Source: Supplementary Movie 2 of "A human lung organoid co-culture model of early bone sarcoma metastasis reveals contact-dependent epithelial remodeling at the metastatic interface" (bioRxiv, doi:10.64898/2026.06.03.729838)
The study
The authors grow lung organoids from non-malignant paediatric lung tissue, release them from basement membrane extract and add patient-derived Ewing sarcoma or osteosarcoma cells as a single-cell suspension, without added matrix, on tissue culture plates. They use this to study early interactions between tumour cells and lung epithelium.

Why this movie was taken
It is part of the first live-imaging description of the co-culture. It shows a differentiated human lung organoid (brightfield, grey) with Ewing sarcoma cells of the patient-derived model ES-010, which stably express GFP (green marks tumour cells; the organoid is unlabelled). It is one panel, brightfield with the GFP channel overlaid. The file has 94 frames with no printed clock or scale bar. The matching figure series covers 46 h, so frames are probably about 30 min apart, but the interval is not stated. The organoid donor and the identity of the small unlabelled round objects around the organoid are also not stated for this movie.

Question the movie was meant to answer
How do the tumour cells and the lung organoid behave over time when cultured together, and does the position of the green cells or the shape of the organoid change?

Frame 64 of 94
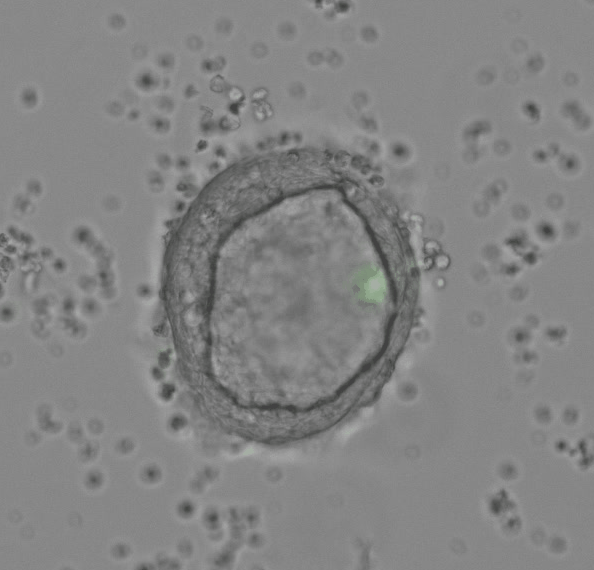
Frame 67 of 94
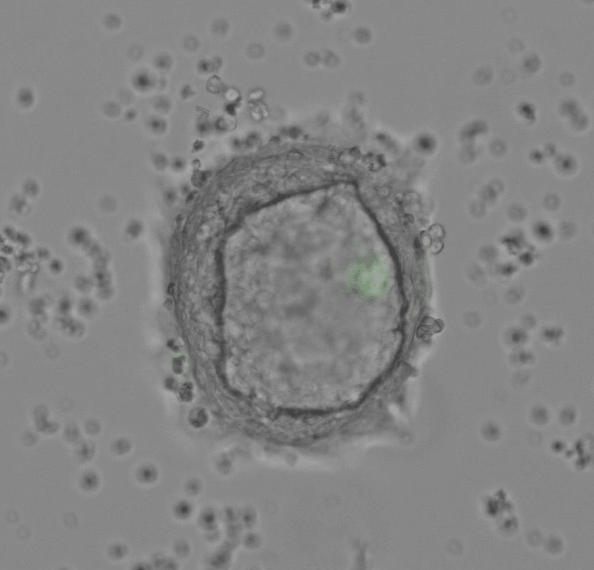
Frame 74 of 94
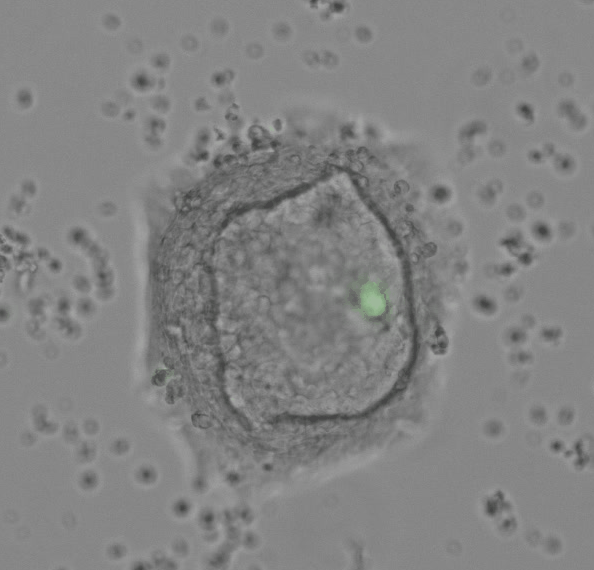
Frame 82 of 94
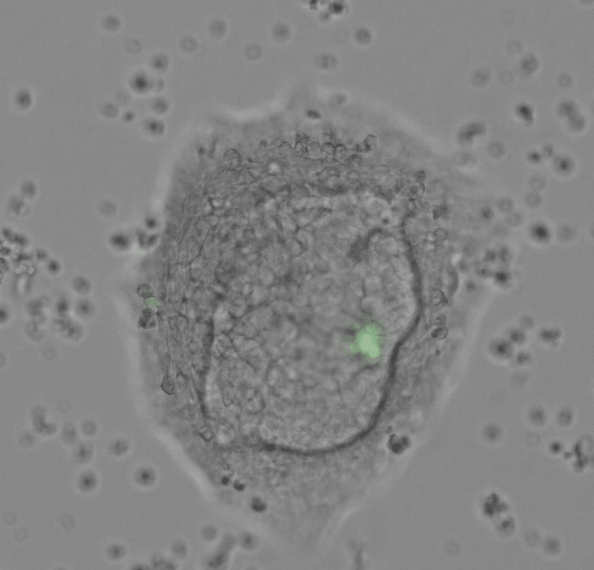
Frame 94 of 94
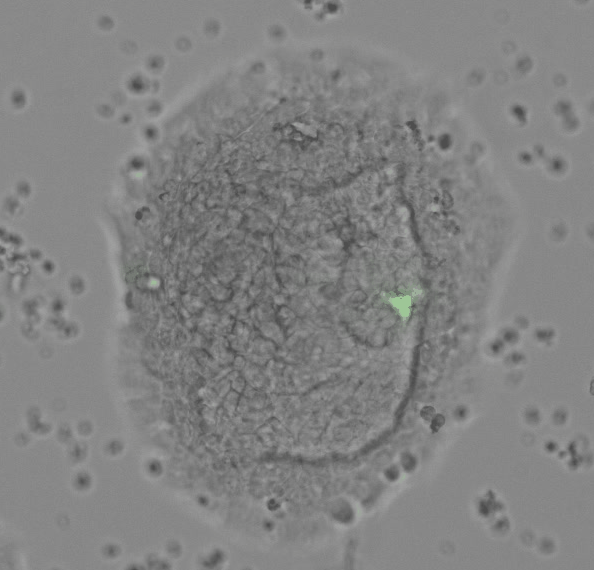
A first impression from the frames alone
The tumour cell abruptly changes behaviour as the epithelium flattens. Seen: between frames 82 and 83 the GFP changes from large and soft to small, bright and sharp. The cell then reverses its course, moves relative to the nearby fold, and becomes angular and finally triangular beside the border. Earlier it was mostly compact or irregular. Inference: it may have gained something to grip, such as matrix laid down by the spreading epithelium, or been freed when the lumen lost height. Better focus alone explains sharpness but not the reversed movement.

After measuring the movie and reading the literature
Organoid stops turning as tumour cell reverses
In one movie, a tumour cell that seemed to change behaviour abruptly had largely been carried round by a turning organoid that stopped turning at that moment; whether the cell then moved by itself could not be established.

What cannot be tested comes first. This is one tumour cell in one organoid, in a flat overlay, with no z-stack, no second movie, no tumour cells alone and no matrix stain. The first reader's proposal, that the cell gained grip or was freed as the lumen flattened, therefore has no direct test here.

The reversal is real. The cell moves from (367,341) at frame 82 to (402,302) at frame 94, and drift is too small to explain it. The shrinkage is not lasting: a mid-level area falls at frame 83, but the outer area and radius do not, and the half-maximum area returns by frames 87-89. Edge gradient relative to peak does not rise. Peak brightness climbs gradually, although radius and concentration fit a step slightly better than a line. Slow focusing and coarse green levels are my inference. Triangular outlines are visible late, but angular and tailed ones occur earlier.

The first reader did not note that the organoid was turning. It turns clockwise in 9 of 9 steps over frames 73-82, in every tissue region tested, and then stops; an independent polar method agrees in 7 of 9, and afterwards no method finds more than 1 of 12 such steps. Before the stop, cell and predicted tissue carriage share direction in 20 of 22 steps, and in frames 76-82 carriage gives 26 of 30 pixels. The end of this ride is the likeliest reason for the timing.

Several results limit that reading. The stop is only the fourth largest of 33 rotation changes, and slow turning resumes later. Two of three cell reversals match a rotation switch within a frame; at frame 70 the cell turned two frames early. Over frames 70-82 carriage explains 48 of 74 pixels, so some separate movement predates frame 82.

After the stop the cell shifts about 41 pixels, roughly 26 micrometres, relative to the global tissue fit, but border tissue moves the same way and could reduce this to perhaps 15-30 pixels. Relative speed is unchanged (5.0 against 5.8 pixels per frame, p=0.47). Active movement and local shear cannot be separated.

The passages read and searched in the paper do not mention rotation or this late behaviour; Figure 2 shows only 37, 40 and 46 h of this phase. Organoid rotation is known (PMC7903752), as is a rotational-to-invasive change in cysts. What remains new is one coincidence in one organoid, worth repeating with z-stacks and mono-culture controls.

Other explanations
A. New grip on matrix laid by the epithelium: needs adhesion/laminin/collagen stains and tumour cells alone, none available; against, speed does not rise (p=0.47) and angular outlines occur earlier; for, angular outlines after 87; 10%. B. Freed by loss of lumen height: needs z-stacks, unavailable; against, footprint grows smoothly through 82 and the cell already moved apart at 70-74; 10%. C. Passive carriage by local or border tissue: for, all eight tissue sectors switch from down to up at 82, the sign still agrees in 9/12 steps, and border tissue moves the same way; against, the median nearby track is only (-9 y, +7 x) against (-39, +35) and most border tracks fall short; 50% for the later displacement. D. Mitotic rounding at 83-86 then spreading at 87-89: for, the measured compact-then-wide sequence; against, no two daughters seen; 5%. E. Stage drift: excluded as main cause.

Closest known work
Nearest: PMC7903752 (passages opened): some pancreas and cholangiocarcinoma organoids rotate as a monolayer, with varying speed and direction. Same: organoid rotation. Different: embedded culture, no tumour cell. PMC12714399 (passages opened): cysts pass from rotational to invasive migration; different: HGF-driven, 3D matrix, and the authors could not follow the same cyst before and after. PMC4426950 (passages opened) and PMC7794350 (passages opened): Ewing cells change adhesion, spreading and migration with EWS/FLI or NKX2-2 level; monolayer, no organoid. PMC8019912 (passages opened): Ewing cells in lung explants, event not found. PMC10903482 (abstract opening only): rotation in human mammary organoids. Left as new: only the coincidence, in one organoid, of the end of a rotation bout during spreading with reversal of a carried tumour cell.

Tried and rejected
Stage drift. Lasting shrinkage. A jump in brightfield focus. Higher speed after 82. A shape not seen before. Rotation as an artefact of one region or one method: rejected by five separate estimates. My own earlier statement that the reversals at both 66 and 72 match rotation switches: narrowed, since the second is off by two frames. Border-tissue tracks as an exact match to the cell: unstable across template sizes, so neither confirmed nor excluded. Rotation before about f60 is too noisy for quantitative claims.

